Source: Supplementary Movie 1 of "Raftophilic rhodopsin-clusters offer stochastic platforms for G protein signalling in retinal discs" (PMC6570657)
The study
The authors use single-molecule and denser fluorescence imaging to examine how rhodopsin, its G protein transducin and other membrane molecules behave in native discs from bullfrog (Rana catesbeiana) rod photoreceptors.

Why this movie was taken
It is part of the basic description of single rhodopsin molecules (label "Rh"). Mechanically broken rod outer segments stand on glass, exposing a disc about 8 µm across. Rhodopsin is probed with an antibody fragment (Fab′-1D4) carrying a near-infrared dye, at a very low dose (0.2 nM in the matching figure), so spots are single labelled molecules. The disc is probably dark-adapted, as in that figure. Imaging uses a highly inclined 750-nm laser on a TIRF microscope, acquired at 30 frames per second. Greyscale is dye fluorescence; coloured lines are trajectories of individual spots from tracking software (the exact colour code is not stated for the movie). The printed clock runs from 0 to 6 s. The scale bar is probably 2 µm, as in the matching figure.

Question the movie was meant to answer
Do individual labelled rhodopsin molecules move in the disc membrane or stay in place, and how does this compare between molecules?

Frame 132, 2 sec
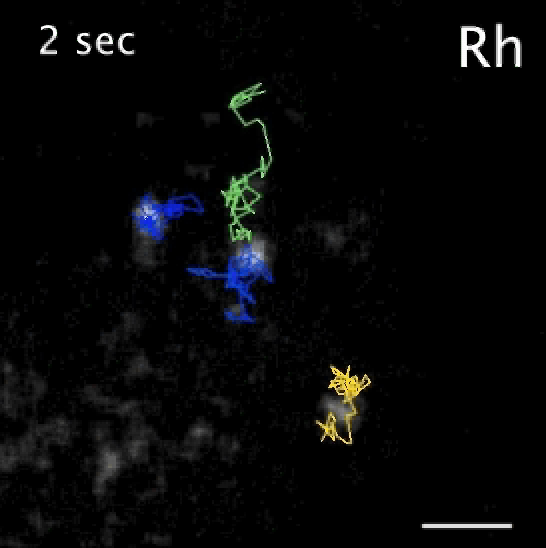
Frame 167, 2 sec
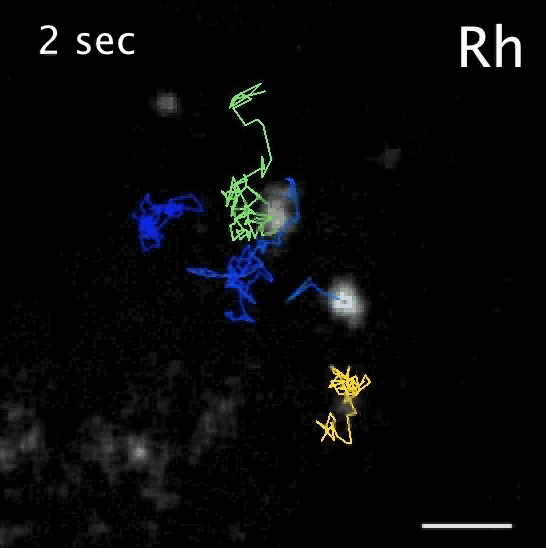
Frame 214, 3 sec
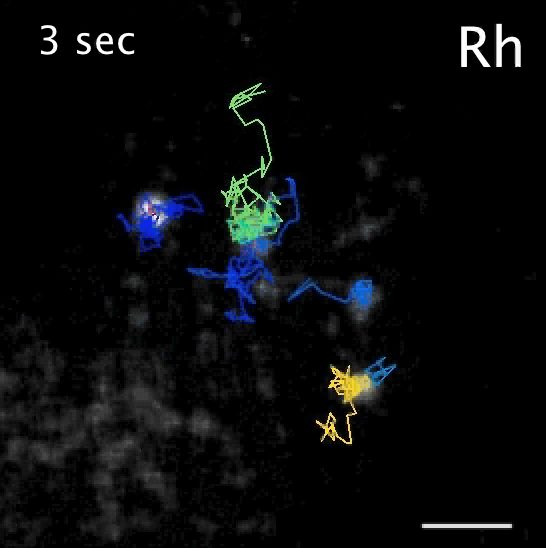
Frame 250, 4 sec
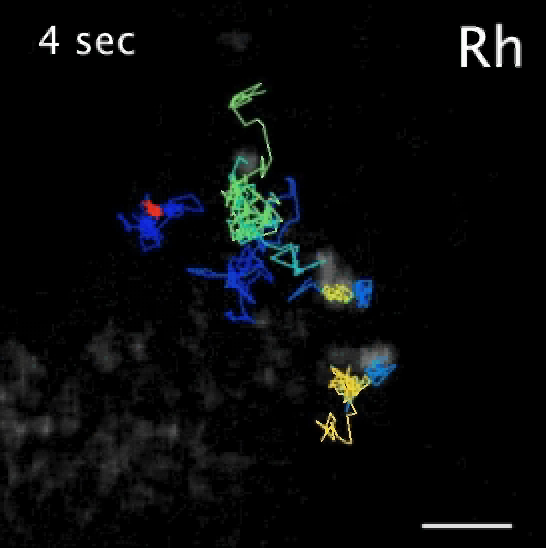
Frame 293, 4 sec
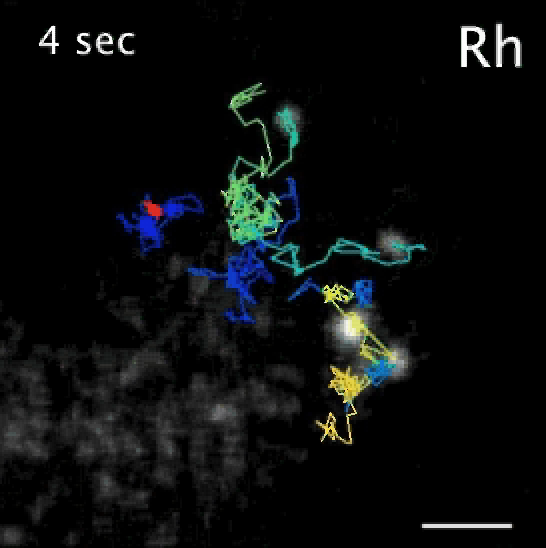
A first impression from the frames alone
A receptor arrives by a fast run, then stays in two successive sub-micron patches for more than a second, and then escapes. Seen: after a run of about 1 µm, the track fills one patch about 0.5 µm or less across (frames ~169-220). A new track then fills a second patch about 0.5 µm away (~226-255), and the receptor leaves in long steps by frame 271. Knowledge: the notes cite bulk diffusion of 0.4-0.5 µm²/s for amphibian rhodopsin, for which the root-mean-square displacement over 0.8 s is about 1.1-1.3 µm. Inference: a freely diffusing receptor at that rate would very rarely stay within a circle about 0.5 µm wide for so long. The notes' appeal to chance is therefore weaker here than for the other pauses. The jump between neighbouring patches could be hopping between compartments or joining two short-lived clusters of unlabelled rhodopsin. The continuing jitter argues against firm sticking to glass.

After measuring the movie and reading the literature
One visual receptor lingers, then wanders off
In one of 12 tracks long enough to test, a labelled rhodopsin spot stays in a patch under about 0.6 µm long for roughly 0.8 s; that pause is real, but the two separate patches, the fast arrival and the long escape steps do not stand up, and the paper already describes slow spells like it.

Rhodopsin drifts in the disc membrane like a boat in a crowded pond. The reader saw one molecule rush in, settle in two neighbouring berths for over a second, and dash out. What cannot be tested comes first: there is one event, in one disc; no hidden Markov fit on clean tracks was possible, and neither incisures nor unlabelled neighbours are visible. The cause of the pause stays open.

The pause itself is real. For about 0.8 s (frames 169-215) the raw spot stays within 0.36 x 0.56 µm at the camera pixel size in the Methods, or 0.44 x 0.69 µm if the movie's bar is 2 µm. It is the second tightest stretch of 12 testable tracks; the tightest is mostly hidden under drawn lines. The break in the coloured line falls on a nearly dark image, and the spot can be followed through it, so one molecule is likely.

The rest is weaker. Later points re-enter the first patch, and splitting the stay in two does no better than in simulated plain diffusion (P = 0.40-0.48). The second stay moves at an ordinary 0.26 µm²/s. On arrival the spot brightens about threefold for four images, more than the paper's two-dye peak, which counts against a single dye throughout. The longest escape step looks like a tracking swap.

Is the pause beyond chance? The reader's argument fits one chosen stretch, but it was picked from a whole movie. Some track would show one with probability 0.02-0.11 under single-state diffusion, 0.07-0.25 under the paper's three states, and 0.27-0.69 with a 1 x 2 µm lobule added; at the bar scale, about 0.83 without any lobule. The ranges reflect 50-94 nm localisation error.

The best reading is a spell in the published slow state, perhaps near an incisure. Measured D is 0.09 µm²/s, inside the 0.05-0.29 range expected from 24 points at 0.16, and 7 of 11 tracks have such a slow spell. Against it, steady diffusion at 0.16 is this tight in only 0.9-6% of single stretches, and 0.77 s in state 1 has 6% odds. Walls alone cannot be told apart from a slow state here.

The paper reports the slow state, its clusters and the effect of cholesterol depletion, and Fig. 1e seems to plot this track. Bulk work had noted lobes and an immobile fraction. What is new is only one long stay; clean track files with incisures marked would show whether such stays exceed the model.

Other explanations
1. Single-state Brownian motion picked out by eye: about 15%. For: 0.11 movie-wide at 50 nm error, 0.83 at the bar scale; patch split no sharper than Brownian. Against: 0.02 at 94 nm.
2. Confinement by incisure or lobule walls without a slow state: about 15%. For: MSD flattens near 0.07 µm² by 0.2-0.3 s (0.11 at bar scale), so the low D may itself come from confinement; authors dropped curved MSD tracks for this reason. Against: it leaves within 1 s; no wall visible. Not separable from the best explanation here.
3. Two discrete traps with a hop: about 5%. Against: re-entry and unsharp split.
4. Two molecules joined: about 7%. For: brightness burst at 167-173 and near-dark image 217. Against: dim spot bridges the break.
5. Brief sticking to glass: about 3%. Against: motion continues; 280-nm gap drawn in Supp. Fig. 2a.

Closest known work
PMC6570657 (opened; source): nearest. Same disc and, it seems, same tracks; transient slow state assigned to clusters. Differs: ensembles, not this event. Left as new: only one stay of about 0.8 s, longer than the mean slow dwell.
PMC2736152 (opened by passages): amphibian discs, D about 0.4 µm²/s after geometry correction, lobes that slow diffusion, variable immobile fraction. Differs: bulk bleaching.
PMC4619631 (opened by passages): AFM of Xenopus discs, lobes about 1.5 µm, nanodomain median 1,042 nm². Differs: static and far smaller than this patch.
PMC7006936 (opened by passages): raft and oligomer simulation citing the source's short-lived clusters.
PMC6226389 (abstract only): hidden Markov detection of confinement; not rhodopsin.

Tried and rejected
Two separate patches. Fast arrival and giant escape step as one molecule's motion. The tightest stretch in the movie, rms 0.056 µm at frame 333, as a stuck molecule: 78% hidden by drawn lines, so set aside after the fact. Movies 2 and 4 as repeats: dense rhodopsin and fluorescent lipid at the rim. Movies 3, 5 and 6 not opened; the paper says they show lipid, transducin and PDE6. Limits: compressed movie, drawn lines hide part of every spot, scale uncertain by about 20%, one disc.

